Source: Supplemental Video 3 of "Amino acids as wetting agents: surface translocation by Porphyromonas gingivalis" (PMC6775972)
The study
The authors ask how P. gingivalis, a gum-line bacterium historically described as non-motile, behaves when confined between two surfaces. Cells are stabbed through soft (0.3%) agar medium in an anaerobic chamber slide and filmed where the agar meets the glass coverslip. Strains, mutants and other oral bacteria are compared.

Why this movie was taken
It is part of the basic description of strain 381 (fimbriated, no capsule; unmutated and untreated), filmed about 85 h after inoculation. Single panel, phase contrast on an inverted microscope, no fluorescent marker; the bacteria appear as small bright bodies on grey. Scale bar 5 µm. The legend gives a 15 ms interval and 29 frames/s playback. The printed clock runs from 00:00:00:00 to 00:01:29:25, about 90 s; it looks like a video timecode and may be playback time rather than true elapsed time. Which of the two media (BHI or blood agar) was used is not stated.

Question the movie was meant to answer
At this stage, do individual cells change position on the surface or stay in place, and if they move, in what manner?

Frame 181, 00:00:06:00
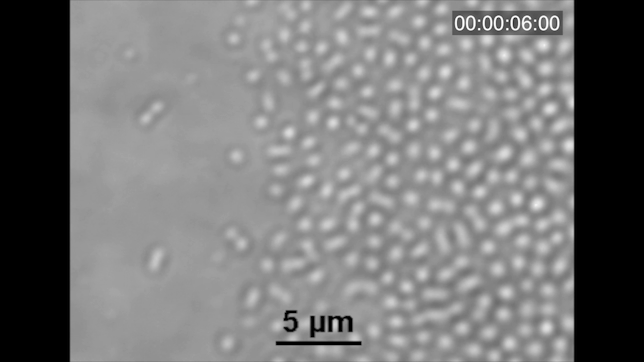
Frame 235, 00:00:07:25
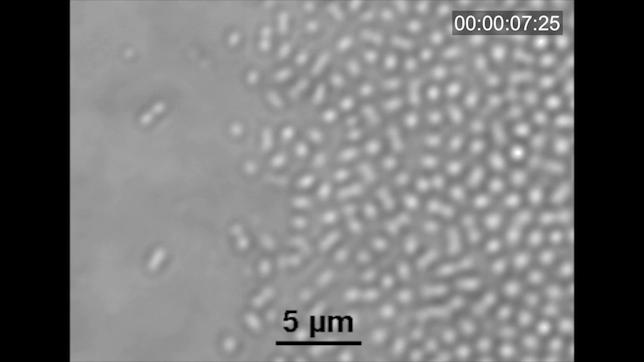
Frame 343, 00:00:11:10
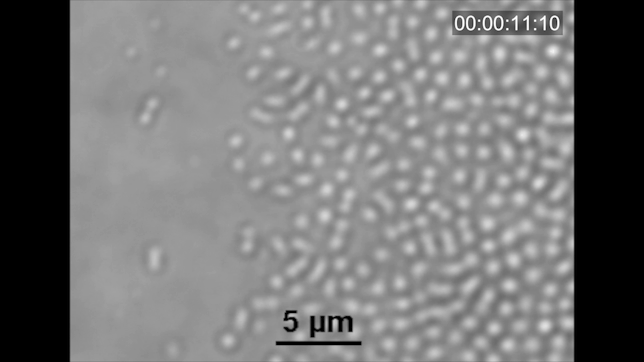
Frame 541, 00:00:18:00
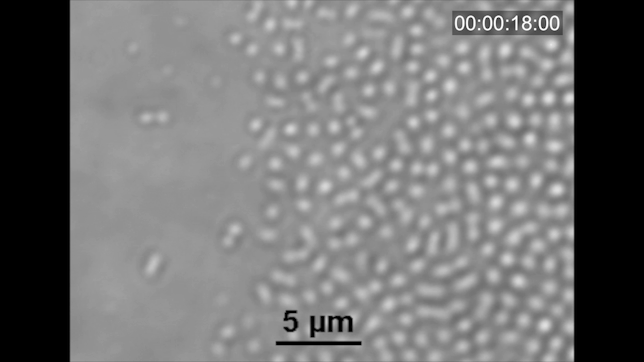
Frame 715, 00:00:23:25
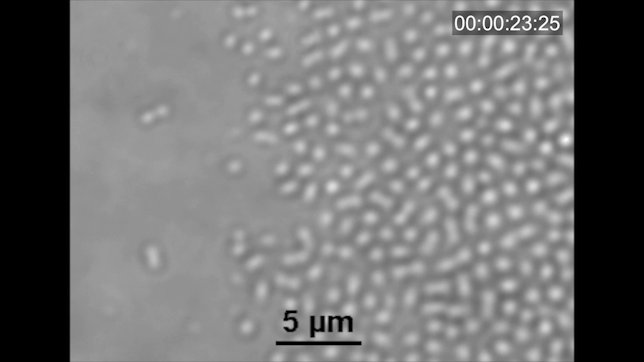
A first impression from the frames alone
A long-lived three-body cluster stays in place and appears to turn slowly clockwise as its neighbours reshuffle. Seen: from about frame 154 to 2079, most close-ups show a rod with a two-lobed body on its inner side and a longer bar or chain below, at almost the same site. Eye estimates: the rod goes from steep, leaning slightly anticlockwise of upright, to about 25-35 degrees above horizontal. The two-lobed body goes from a backward slant through upright (about 462-1078) to a forward slant (about 1309-2079). The bar goes from slightly rising to descending by about 45 degrees (1694-2002). All three turn in the same sense and largely without the fast rocking of the outlying cell. The notes describe only brief alignments in this area. Inference: the bodies could be joined by adhesins or matrix and turned by a slow local shear, by crowding, or by a weak cell-generated torque. Established: type IX secretion powers gliding through a rotary motor in related Bacteroidetes; nothing here shows that motor acting. Caveats: identity is linked across widely spaced frames, orientation has 180-degree ambiguity, and the rod-to-bar direction does not clearly rotate, so this is not shown to be a rigid body.

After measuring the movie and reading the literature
Three jammed bacteria turn, probably by chance
In a crowded layer of gum bacteria, three neighbouring cells stay together and end up turned about 65–80 degrees clockwise, but the turn is jerky, two of the three later swing back, and 4 of 10 securely tracked other cells in the same film turned as far, mostly the other way.

At about 85 h, P. gingivalis 381 forms a crowded moving layer under agar. The first reader saw a rod, a two-lobed neighbour and a chain-like bar that seemed to stay together and turn slowly clockwise, and suggested joining, shear or a weak torque. No loose killed layer or mutant layer could be measured in the five other movies opened, so cause is untested.

The persistence is real: 3 of 3 bodies were followed through every distinct picture from frame 156 to the end. By frame 2081 all three had turned clockwise, +82°, +71° and +65°, and these values do not depend on tracker settings. The reader's eye estimates were good.

The slow joint rotation is not supported. Half of all steps are anticlockwise, with plateaus and back-swings. Soon after the reader's window, the rod returns to its starting angle and the two-lobed body goes about 70° beyond its own; the bar stays about 70° clockwise. The bodies are not one rigid object: while each turns 65–82°, the bearings from rod to bar and from two-lobed body to bar change by only -22° and -4°.

Nor is the size unusual for this layer. Of 10 other bodies whose turn was stable to tracker settings, 4 turned at least 65°, three of them anticlockwise, and RMS was 90°. Against its own sign-flipped blocks, each cluster body gives p = 0.20–0.28.

Some measurements go the other way. A joint test of all three gives p = 0.06 without correction for choosing the trio. Among the slowest-stepping bodies, the three cluster bodies turned furthest, with 0 of 5 controls reaching 65°. A fourth neighbour also went clockwise. A body I first thought turned oppositely proved ambiguous and is withdrawn. So a mild local bias remains possible.

One feature stands: rod and two-lobed body stay 1.17–1.38 µm apart through the window and their angle changes correlate at about 0.5, then they loosen and turn separately. Side-by-side packing suffices (inference); a bond is not excluded.

The best reading, inferred at about 80%, is a caged rotational walk. The source already reports cells confined by neighbours within 1–2 µm, though I found no orientation analysis in its text passages, Fig. 1 or Supplemental Figs 1–2. Caged cells reorienting on escape are known in dense E. coli (PMC11238424). What is left as new is a handful of angle traces from one movie.

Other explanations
1. Rigid bound triplet turning as a unit (about 2%). For: 3 of 3 bodies stay nearby. Against: bearings A–C and B–C change -22° and -4° while the bodies turn 65–82°; A–C and B–C increments uncorrelated at one and five pictures (A–C 0.22 at 20 pictures).
2. Slow local shear, crowding drift or defect motion turning this patch (about 15%). For: 4 of 4 secure bodies here (A, B, C, E) turned clockwise; joint p = 0.06; bearing C to E also +50 to +60°. Against: C and E increments anticorrelated (-0.29 to -0.41), plateaus, later reversal of A and B. I had counted body D, which first appeared to turn -110°, against shear; a check shows its sense is ambiguous, so it is withdrawn.
3. Weak one-handed torque from the cells' own motor (about 3%). For: shared sense. Against: equal clockwise and anticlockwise steps; 4 of 10 stable controls clockwise; reversal. No motor was tested.
4. Bound A–B pair (compatible with the main reading; about 10%). For: spacing 1.26 ± 0.05 µm, increment correlation 0.48 against far pairs 0.01 ± 0.12. Against: spacing fits side-by-side packing; the pair loosened and members rotated separately. Another close pair (bodies 5 and 12, 1.38 µm) had correlation 0.25, so some co-turning occurs in ordinary neighbours.
5. Mistaken identity of A, B or C (under 5%). Against: overlays and round-trip agreement.

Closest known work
PMC6775972 (source, opened in passages): same movie; confined sub-diffusive translation. No rotation analysis found.
PMC11238424, Emergence of bacterial glass (opened, passages): the nearest known result outside the source. Same: caged cells in a 2D layer, orientation traced through a cage escape, local alignment. Differs: flagellated, longer E. coli, much denser, glass transition.
PMC7847538 (opened, passages): same strain and chamber system; subdiffusive motion and cell-on-cell rolling. No turning cluster in passages read.
PMC9400583 (abstract only): contacts reorient active probes among colloidal rods.
PMC12635249 (abstract only): Bacteroidota gliding motor; not tested here.
Left as new: only angle traces for a few confined P. gingivalis cells (3 cluster bodies and 10 stable controls, one movie).

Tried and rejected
Refilling of the site by other cells: rejected for 3 of 3 bodies. Rigid rotation: rejected. Steady torque: not supported. Plain shuffled steps (109–125°) give too wide a null because steps are anticorrelated; ten-picture blocks were used. The joint test failed on an array error in a check and was rerun in a check. The 17-body RMS of 100° included 4 tracks later found ambiguous by 180° (bodies 3, 8, 13, 14); it is replaced by 10 stable controls, RMS 90°. A statement in my first version that gave a caging time in seconds had no measurement behind it and is removed. Later window 766–2691: 10 tracks without steps above 30° had RMS 92°, but it includes one body (-240°) at the position of ambiguous body 8, and its tracks were not retested for penalty.

